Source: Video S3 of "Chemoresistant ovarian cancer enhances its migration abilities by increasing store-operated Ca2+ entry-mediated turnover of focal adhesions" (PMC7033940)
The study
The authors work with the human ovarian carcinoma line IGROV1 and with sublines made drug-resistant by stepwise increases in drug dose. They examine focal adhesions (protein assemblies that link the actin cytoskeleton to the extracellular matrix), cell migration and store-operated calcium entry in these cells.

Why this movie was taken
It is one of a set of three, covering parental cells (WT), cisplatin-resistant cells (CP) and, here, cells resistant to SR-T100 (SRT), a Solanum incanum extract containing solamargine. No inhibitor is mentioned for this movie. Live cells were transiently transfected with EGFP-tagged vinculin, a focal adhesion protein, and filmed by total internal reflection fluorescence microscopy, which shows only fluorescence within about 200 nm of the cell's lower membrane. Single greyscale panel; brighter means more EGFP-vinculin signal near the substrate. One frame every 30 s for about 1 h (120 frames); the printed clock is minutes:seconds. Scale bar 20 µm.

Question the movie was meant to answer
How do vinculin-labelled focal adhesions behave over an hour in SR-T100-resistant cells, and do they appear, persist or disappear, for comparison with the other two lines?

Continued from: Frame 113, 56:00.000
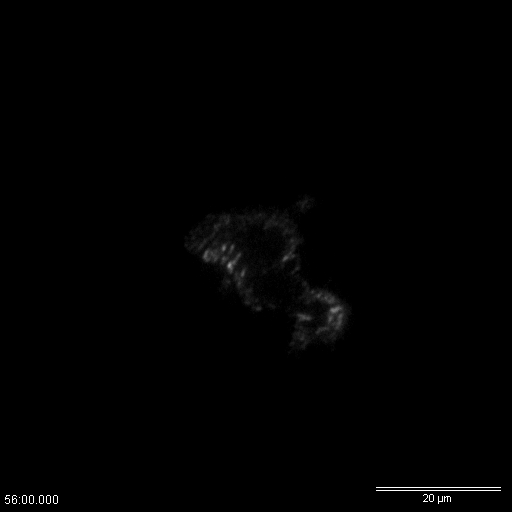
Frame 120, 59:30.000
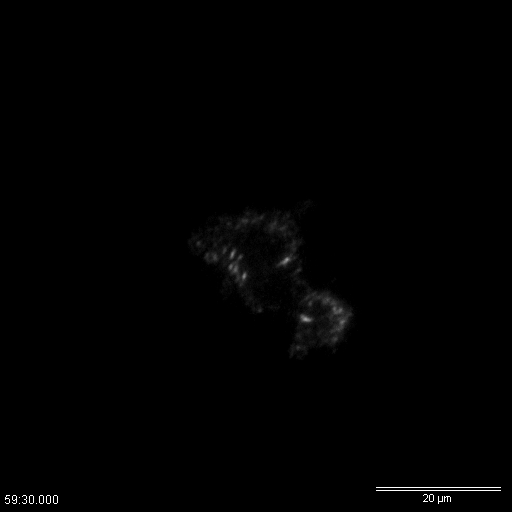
The cell is reinforcing two opposing footholds while loosening others. On the opposite margin, the lower streak gathers more vinculin from 57:00 and becomes a sharp bar about 2 µm long that persists to 59:30. The separate lobe's inner streak condenses by 58:00 into the lobe's strongest adhesion. Both gain while much of the surrounding signal falls, so focus cannot explain them; actin bundles there possibly carry more load.

Along the main body's other margin, the long slanted streak breaks into short parallel pieces and the outermost plaque fades, consistent with partial disassembly. In the lobe, the notch fills by 57:00, the new lower streak dissolves into haze, and the rim advances by less than 1 µm. The corner patch is nearly gone.

Over the hour, this cell's adhesions appear, persist and disappear side by side. It has given up the lobe's tip and both corners of its broad side, so its outer span has drawn in by about a third, but the area bearing vinculin has not clearly fallen: the cell has become more compact rather than migrated. Whether resistance causes this needs more cells of each line.

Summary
Focal adhesions tie integrins to actin through talin. Vinculin can join talin with little load and accumulates as adhesions mature (PMC8009661), so EGFP-vinculin marks footholds and only suggests which are loaded. This cell gripped mainly at its periphery, with streaks about 1–3 µm long that changed within minutes. It lost inner adhesions behind its broad side by about 4:30 and released the separate lobe's tapering tip at 12:00–13:00, drawing that edge in by 8–9 µm, then about 2 µm more by 18:00. One inward streak on the opposite margin grew to 4–5 µm by 23:00 and broke up by 26:30. Along the other margin, slim parallel adhesions repeatedly exchanged dominance. The broad side's far corner thinned gradually from about 12:00 and was empty by 38:00; the corner patch faded mainly after 50:00. The lobe's inner streak formed by 5:30 and kept nearly the same place to 59:30. The lobe's inner lower extension regrew by only 1–2 µm. The span enclosing all adhesions shrank by about a third, yet the area bearing vinculin did not clearly fall. Brief dimming, as at 35:00, was probably optical.

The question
The movie answers this partly. In this SR-T100-resistant cell, adhesions appear (lobe's inner streak by 5:30; opposite-margin bar, 55:30–59:30), persist (the inner streak for over 50 minutes, with fluctuations) and disappear (lobe tip by 13:00; long inward streak by 26:30; far corner by 38:00; corner patch by 59:30). Turnover is therefore active and uneven, not frozen. Lifetimes are less certain, because focus changes and membrane lift also lower the signal. In the companion movies, the WT cell keeps large streaks in place: its adhesion pattern correlates with itself at 0.90 after 10 minutes and 0.66 after 40, against 0.72 and 0.36 here. Two CP cells give 0.68 and 0.51, and 0.78 and 0.73. This SRT cell thus rearranges more than the WT cell, but with one or two cells per line, differing image quality and an uncalibrated clock on the WT movie, it cannot show that resistance or store-operated calcium entry causes it.

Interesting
1. Some sites last while their vinculin varies: the lobe's inner streak is weakest at 30:00 and more than doubles by 34:30 as the rest of the cell dims. Integrins or actin may hold the site. I am fairly sure of the gain, less of the cause, and the earlier fall may be partly focus. Imaging vinculin with integrin, with focus lock and vinculin FRAP, would test it.

2. Neighbouring slim adhesions alternate in strength (20:00–24:00, 27:30, 36:30), perhaps because load passes between actin bundles. I am fairly sure of the uneven changes, but load transfer is a guess: loss could follow falling tension or a contractile burst, as in microtubule-triggered disassembly (PMC11217342). Traction-force imaging with labelled actin, or laser-cutting one bundle, would show whether its neighbour gains vinculin.

3. The cell becomes compact without a clear loss of adhesive area: the tip and both corners let go while adhesions gather nearer the body and within the lobe. Contraction may be poorly coupled to protrusion, or the edges may lift. I am fairly sure of the smaller span. A membrane marker in TIRF and widefield, with mild myosin inhibition, would separate these.

